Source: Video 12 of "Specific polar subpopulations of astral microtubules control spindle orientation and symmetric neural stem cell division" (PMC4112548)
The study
The authors image dividing neural progenitors in embryonic mouse neocortex, live and fixed, and use very low doses of microtubule drugs and changes in the protein LGN to test how the mitotic spindle is oriented.

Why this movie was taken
It is one of a set comparing apical progenitors with solvent (DMSO) or 30 pM nocodazole, a microtubule polymerization inhibitor. It shows a coronal slice of E14.5 Tis21::GFP dorsolateral telencephalon in culture. The cell of interest is a neurogenic (Tis21::GFP-positive) apical progenitor. The caption says 30 pM nocodazole, but captions and figure panels in this set seem inconsistent, so it may be the DMSO control. Grey is described as DNA (Hoechst 33342); the chromosome plate stands in for the spindle. The first frame looks different from the last, and why is not stated. One unlabelled panel, 5 frames, 3 min apart, 12 min in total; no scale bar or clock.

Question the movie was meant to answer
How is the chromosome plate oriented relative to the apical (ventricular) surface, and does its angle change over time?

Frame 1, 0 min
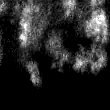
Apical progenitors line the ventricle of the embryonic neocortex as a tall, polarized epithelium. Their nuclei migrate during the cell cycle and normally reach the apical surface for mitosis. There, astral microtubules link the spindle poles to the cortex, where LGN helps recruit force-generating dynein. A spindle parallel to the surface holds its chromosome plate perpendicular to it, so cleavage can share the thin apical domain between both daughters; because that domain is small, an oblique cleavage can bypass it (PMC8566538). The experiment asks whether subtly perturbing astral microtubules changes how steadily the plate is held, though whether this slice received nocodazole or DMSO is uncertain.

No progenitor here holds its chromosomes in a clear metaphase plate. Hoechst-stained chromatin ends against a dark space, most likely the ventricle, with other nuclei stacked basally. Three bodies at this border could belong to mitotic cells. One is dim, irregular chromatin with a ragged apical end in the middle of the field, which could be a prometaphase cell or a nucleus still arriving. Beside it two clumpy masses are joined by fainter signal, perhaps one loose ring of chromosomes or two neighbouring nuclei. On its other side a slender, compact body leans about 16-20° off the apicobasal axis; it resembles a plate seen edge-on but is shorter than the plates in DMSO-labelled movies of this set, so it may be the end of an interphase nucleus. One frame cannot show rotation.

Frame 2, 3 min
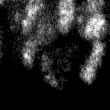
A progenitor at the ventricular border is probably in prometaphase, its chromosomes spread around a spindle that has not yet gathered them into a plate. In the middle of the field, a rounded zone about as tall as a mitotic figure holds a dim, irregular rosette of Hoechst-stained DNA: a brighter curved rim on one side and fainter clumps inside. Its dimness suggests that much of the chromatin lies outside the optical section. DMSO-labelled progenitors of this set show a similar clumpy figure shortly before a plate forms.

Next to it, where two clumps lay side by side, chromatin forms a single dense bar leaning about 21° off the apicobasal axis. It carries roughly the Hoechst signal of the two clumps together, so congression of one prometaphase ring, now seen edge-on, is one explanation. But the bar is nearly half as long again as the control plates, so it may instead be an elongated nucleus or two bodies in line.

The surrounding nuclei changed outline more than in most 3 min steps of the control movies, too much for interkinetic migration alone, so the tissue or the focal plane shifted. The slender body I read as possibly plate-like cannot be followed securely. No plate angle can yet be assigned to the central cell.

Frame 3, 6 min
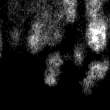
The central progenitor has probably reached metaphase: kinetochore microtubules and motors have gathered its scattered chromosomes onto the spindle equator. Where the dim rosette lay at 3 min, allowing for drift of the tissue, Hoechst-stained DNA now forms one elongated body with nearly empty space on both sides, about as long and as narrow as the metaphase plates in DMSO-labelled movies of this set. It leans about 13-15° off the apicobasal axis, so its spindle is probably near-planar and slightly oblique. The exact angle depends on the ventricular surface, which these sparse nuclei define only to within about 15°. Congression within 3 min is plausible, although a focal shift into the middle of the chromatin probably adds to the brightening.

The neighbouring bar is shorter and dimmer and now leans about 40-45°, against 21° before, with a broad basal part and a tapering apical tail. It moved apically with the bright nucleus above it, which points to tissue drift, but drift alone would not change its angle. A turning spindle could; so could a different section through an irregular nucleus, which its loss of signal favours. Neighbouring nuclei again changed outline, so I would not call this rotation of a plate.

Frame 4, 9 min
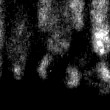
The central progenitor has very probably entered anaphase: loss of cohesion has let its spindle pull sister chromatids apart along the ventricular border. Where the plate stood at 6 min, two Hoechst-stained masses now flank a DNA-free gap, and the drift-corrected position of the plate falls almost exactly midway between them. They stand as far apart as the late-anaphase sets in DMSO-labelled movies of this set, each is clearly shorter than the plate, and their Hoechst signals together are close to that of the plate, as expected if it split in two.

The line joining the masses tilts about 21° from the horizontal of the field. A plate at right angles to that line would lean about 21°, close to the 13-15° measured at 6 min, so the spindle turned little, if at all, as it entered anaphase. The border itself may slope the same way, which would make the division closer to planar than these angles suggest.

The slimmer mass leans 15-20° off the apicobasal axis while its broader partner stands upright. Unequal focus could explain that difference, but as no intermediate was captured, two unrelated nuclei are not excluded. The chromatin near the bar's former site appears to lean the other way, but the field edge cuts it off, so its angle says nothing about rotation.

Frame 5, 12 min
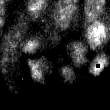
The central progenitor is probably in late anaphase or telophase, with spindle elongation finished and the daughters' chromatin no longer moving apart. The two masses stay about as far apart as at 9 min, and the line joining them is flatter, about 7° against 21°. A stop in separation fits this stage: in a DMSO-labelled movie of this set, sister sets came closer again and changed their lean by 13-21° within 3 min of reaching full separation. The flattening could be the daughters settling level with the surface, as in another DMSO-labelled cell whose plates became more upright through anaphase, but it could also come from a tilt of the section.

The identity of these masses is less secure than at 9 min. The mass that was slim has reversed its lean, widened and doubled its Hoechst signal, while its partner has shrunk to about half. Sister nuclei do not gain and lose DNA, so focus has shifted, or another nucleus now overlaps one of them.

Near the bar's former site a compact body leans about 35°, but it is shorter than a metaphase plate and cannot be linked to the clipped chromatin seen there at 9 min, so it is no evidence of spindle rocking. The small square on it is an overlay, not missing DNA; a similar mark in a control movie lies on a nucleus that is not dividing, so it need not mark the followed cell. Nuclei elsewhere also changed outline, so a nocodazole effect cannot be concluded.

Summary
Apical progenitors divide at the ventricular surface. Astral microtubules, pulled by cortical dynein recruited partly through LGN, hold the spindle near-parallel to that surface, so the chromosome plate stands perpendicular to it and both daughters can inherit apical domain. None of these proteins is labelled here; only Hoechst-stained DNA reports on the spindle.

The most coherent reading is one progenitor dividing in the middle of the field. At 0 min its chromatin was dim and irregular, and at 3 min it formed a rosette like prometaphase. At 6 min a compact plate leaned about 13-15° off the apicobasal axis. By 9 min two masses flanked the plate's drift-corrected position, as far apart as late-anaphase sets in DMSO-labelled movies, on an axis tilted about 21°. At 12 min they were no farther apart and the axis was about 7°. A neighbouring dense bar leaned about 21° at 3 min and 40-45° at 6 min, but it was longer than a plate and was not traceable afterwards. Surrounding nuclei changed enough between frames to show focal or tissue shifts, so no identity is certain.

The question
The plate of the likely dividing cell stood close to perpendicular to the ventricular surface, so its spindle was near-planar and slightly oblique. Only one frame shows that plate. Set beside the division axis that follows, the angle runs from about 14° to 21° to 7°. Changes of this size are no larger than the uncertainty in the surface line (about 15°), and a plate in a DMSO-labelled movie of the same set swung by about 28° in 3 min. The movie therefore gives no secure evidence of rotation. Since the treatment is also uncertain, it cannot show whether nocodazole changed spindle behaviour.

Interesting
1. The division axis flattens from about 21° to 7° between 9 and 12 min. A progenitor could level its division during late anaphase or telophase; epidermal cells correct division orientation in telophase (PMC6959978). Confidence is low, because focus clearly changed in this interval. Three-dimensional imaging with labelled histone and spindle poles would test this.

2. Two clumps at 0 min and the bar at 3 min carry about the same Hoechst signal, so they could be one prometaphase ring that turned edge-on in a second progenitor. The bar is nearly half as long again as the control plates, so an elongated nucleus is at least as likely. Phospho-histone H3 staining or faster stacks would separate them.

3. The two masses at 9 min together hold about the signal of the plate at 6 min, which supports a split plate. By 12 min one had doubled and the other halved, probably through focus or overlap. Full-depth stacks, with DNA summed through each daughter, would show whether the sets really are sisters.

